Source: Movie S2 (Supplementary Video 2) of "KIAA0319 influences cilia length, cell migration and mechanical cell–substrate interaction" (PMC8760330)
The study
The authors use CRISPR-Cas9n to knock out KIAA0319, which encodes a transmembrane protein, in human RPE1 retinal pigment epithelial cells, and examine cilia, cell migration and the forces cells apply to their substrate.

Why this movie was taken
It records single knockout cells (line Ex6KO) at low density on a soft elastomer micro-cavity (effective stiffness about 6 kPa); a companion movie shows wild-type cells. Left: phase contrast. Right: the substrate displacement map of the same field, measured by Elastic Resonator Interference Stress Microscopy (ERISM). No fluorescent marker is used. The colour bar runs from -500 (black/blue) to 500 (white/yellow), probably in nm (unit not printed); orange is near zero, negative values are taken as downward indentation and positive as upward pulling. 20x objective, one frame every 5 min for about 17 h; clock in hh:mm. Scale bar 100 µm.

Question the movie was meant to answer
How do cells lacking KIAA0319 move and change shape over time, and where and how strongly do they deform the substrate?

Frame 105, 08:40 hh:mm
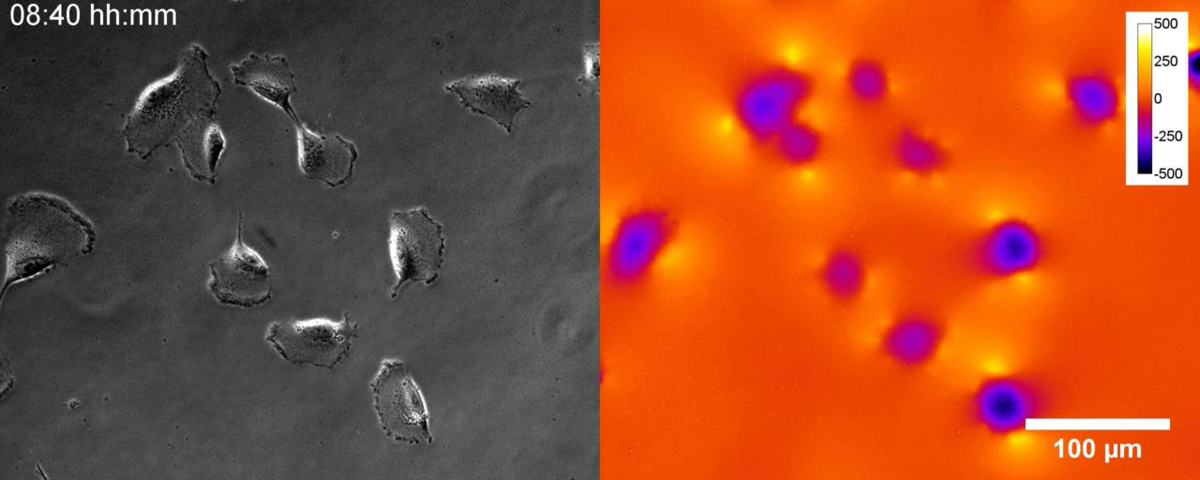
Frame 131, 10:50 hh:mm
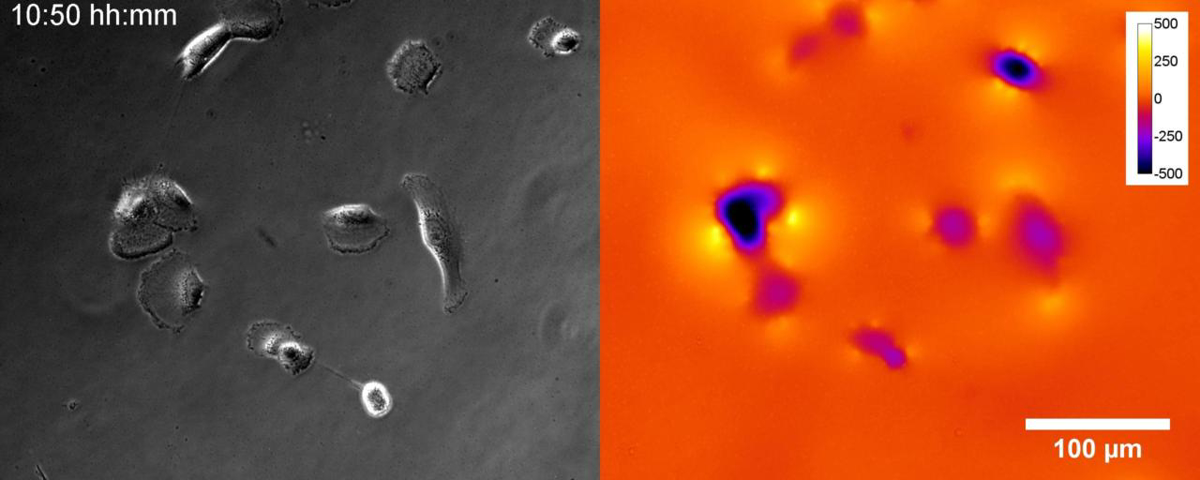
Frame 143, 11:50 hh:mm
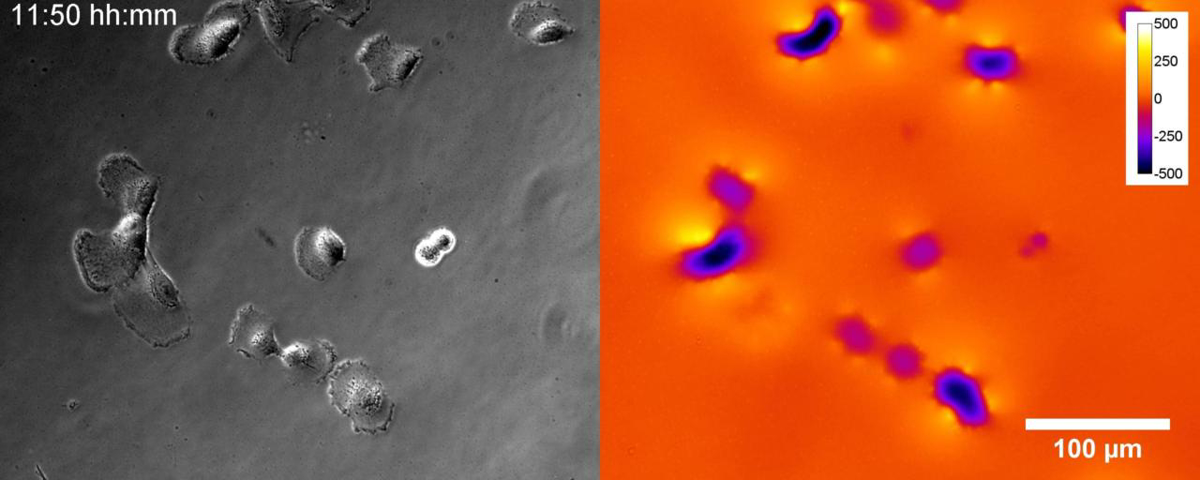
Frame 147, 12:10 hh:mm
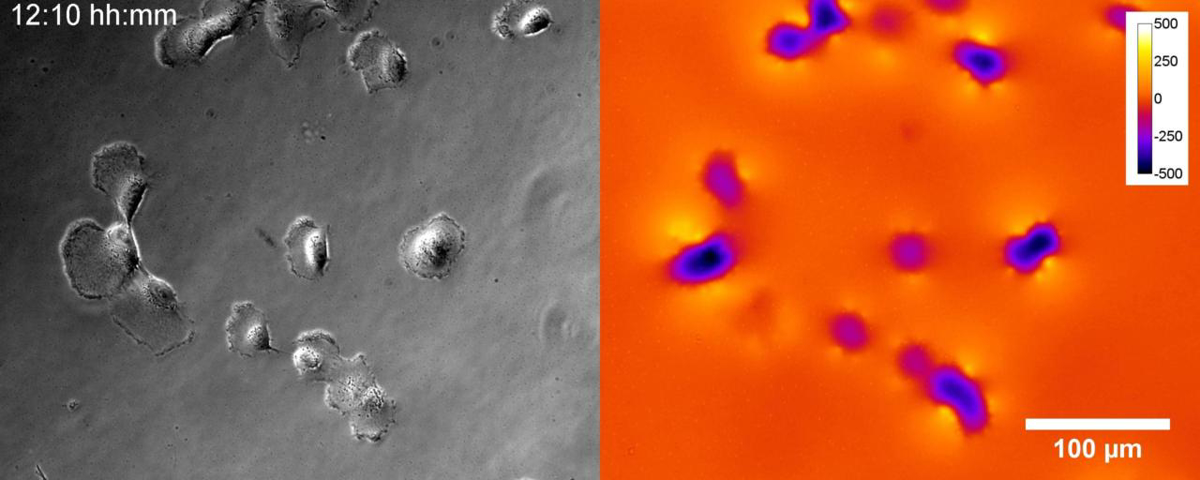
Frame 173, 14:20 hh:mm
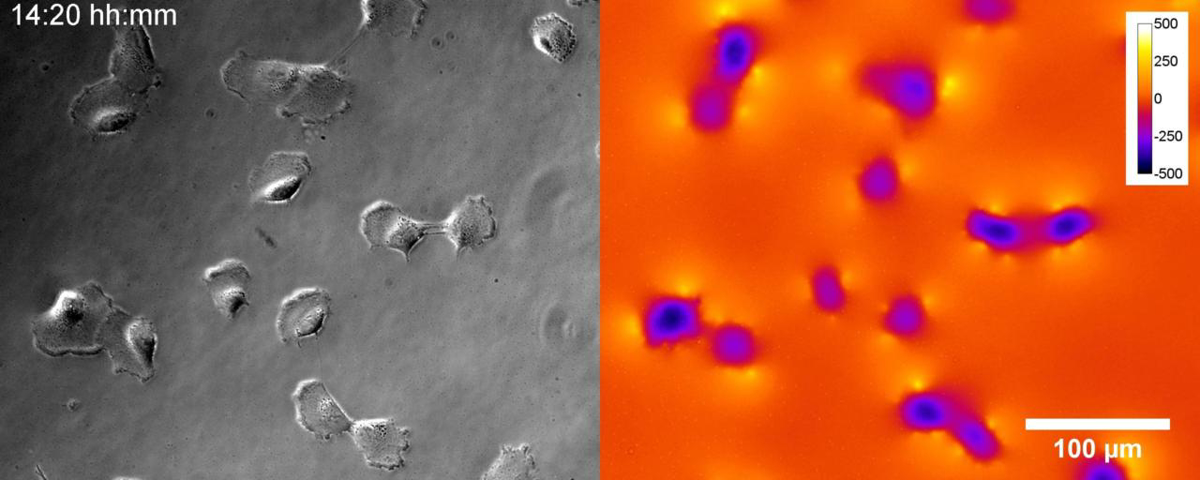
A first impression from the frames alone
One spread cell reversibly stops denting the gel without rounding, three times, while joined to neighbours. Seen: its dent falls to almost nothing at 07:35, 11:50-12:10 and 14:50 while it stays spread with a lamella, and returns each time as it separates. It was already pulling weakly (about -115 at 06:50) before the first loss, and a contact at 14:20 did not silence it at once. Inference: tension could pass through cell-cell links, adhesions could be dismantled locally, or a strong neighbour's flank lift could cancel a weak dent. Each episode lies beside another pulling cell, so mechanical cancellation in the map must be excluded first.

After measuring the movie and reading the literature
Joined spread cell loses its dent, keeps edge lift
In one movie, a spread, non-dividing knockout cell three times lost most or all of the dent it presses into the soft gel while joined to a neighbour, still lifted the gel at its free edge, and regained the dent as the cells came apart.

Untested first: nothing in these movies measures horizontal traction, adhesions or junction tension, so the cause of what follows is inference.

An isolated RPE1 cell presses the gel down under its body and lifts it at its ends, the paper's own signature of contraction. Does one spread, joined knockout cell really stop pressing three times?

The drop is there in 3 of 3 named episodes, and complete at the nucleus in 2 of 3. After decoding the colour map, the dent fell from about -140 to between -20 and -42 nm at 07:25-07:40, from -147 to +8 nm at 11:55, and from -267 to about -5 nm at 14:50-14:55, then returned to -154, -126 and -199 nm. The cell stayed spread and did not round. Other dents remained in the same frames, which speaks against display or focus faults.

"Stops pulling" is too strong. Its free edge still lifted the gel by 58-82 nm at the minima, although this fell by about half in two episodes.

Could a neighbour's lift hide the dent? Lift can be large enough. An approximate stress inversion shows little or no downward stress at the three minima for three assumed thicknesses, and an added dent is detected. But the inversion uses an assumed kernel, is slightly negative at one frame (f93), and turns positive beside strong lift, so it may mask a weak dent. In episode 3 the neighbour side is a dent shoulder, not lift. Full cancellation is unlikely; a partial share is possible in episode 2.

Two more knockout cells in this movie show a similar drop, with less certain nucleus positions. The wild-type movie gave no clean case, but the tracker missed episode 3 too, so no genotype claim is possible.

For the named cell, all three losses came while joined and all three recoveries as the link thinned or broke, by eye. I infer that load passes through the link and the arch over the nucleus relaxes. Several findings speak against a simple contact rule: many joined cells keep deep dents, contact first deepened the dent in episode 3, and the two further cells recovered while still touching neighbours. Flattening by stretch, which I did not measure, is the main rival.

The paper excluded touching cells from its force analysis, and its free-cell example traces in Fig S2 never reach zero. The principle is known from neural crest collisions, where traction near a contact falls and jumps on separation. What remains new is a vertical, near-total loss under the nucleus in RPE1 knockout cells, from one movie.

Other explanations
1. Flattening or stretching alone, contact incidental. For: cells look flat and drawn out when the dent is lost; cells 2 and 3 recover without separating; a long cell at the lower left weakens after the target leaves it (f192-195). Against: the non-mitotic full losses I inspected were all in joined cells, though I went looking among joined cells. About 30%; overlaps with the favoured view and was not separated from it.

2. Cancellation by a neighbour's lift. For: lift at 60 px from strong dents is large enough in some cases (90th percentile: median 79, p95 186 nm, n=137). Inversion values at the nucleus turn positive, up to +357 at h5, f144, so the inversion may carry upward bias from nearby lift that could hide a weak dent. Against: no thickness gives substantial downward stress at f92, f144 or f180, and in episode 3 the neighbour side is a dent shoulder. The transplant test shows that an added dent is detected; it does not by itself prove unmixing. As the full explanation about 8%; partial contribution likely in episode 2.

3. Ordinary migratory fluctuation or a general drop in contraction. The paper reports force drops as speed rises in free cells; its example KO trace never approaches zero. About 10%.

4. Mitosis: real in other cells, but this cell neither rounds nor divides from f78 to f195. Under 1%.

5. Display, focus or drift: other dents in the same frames remain. About 1%.

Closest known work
Nearest, opened: PMC5988567 (Dev Cell 2018, Xenopus neural crest). Same: traction near the contact falls on collision while the free edge keeps pulling, tension across the junction is inferred and supported by ablation, traction at the rear rises on separation; adhesions near the contact disassemble through N-cadherin/Src/FAK. Differs: in-plane traction near the contact, not the vertical dent under the nucleus; other cell type. What is left as new: the vertical readout, a near-total loss under the nucleus, repetition three times in one RPE1 KO cell.

PMC4552721 (opened): neural crest clusters carry force at free edges, pulling junctions apart. No vertical readout.

PMC10511242 (opened): MDCK doublets on H-patterns have lower strain energy than singlets, tension redistributed by the junction. Fixed pattern, no collisions.

PMC8760330 (opened): source; free cells only.

PMC12643016 (ERISM method): not opened. Searches in checks showed no paper, by title and opening, on reversible loss of central indentation in a joined spread cell.

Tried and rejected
First stress inversion: dominated by a spurious low-frequency offset; discarded, repeated with a band limit and with scale and colour bars blanked. Automatic dent tracker: flagged episodes 1 and 2, missed episode 3, so its negatives are only indicative. Possible WT example, S1 f118-142 (fan lamella with lift, no dent): rejected, because its nucleus lies lower near the scale bar and has a dent. Other WT losses (f85-89, f112-114, f152-158): mitotic rounding. Lift size alone was not used to exclude cancellation, because it can be large enough. Cell area, length, height and contact length were not measured; 'stretched' and 'thinning link' are visual judgements.

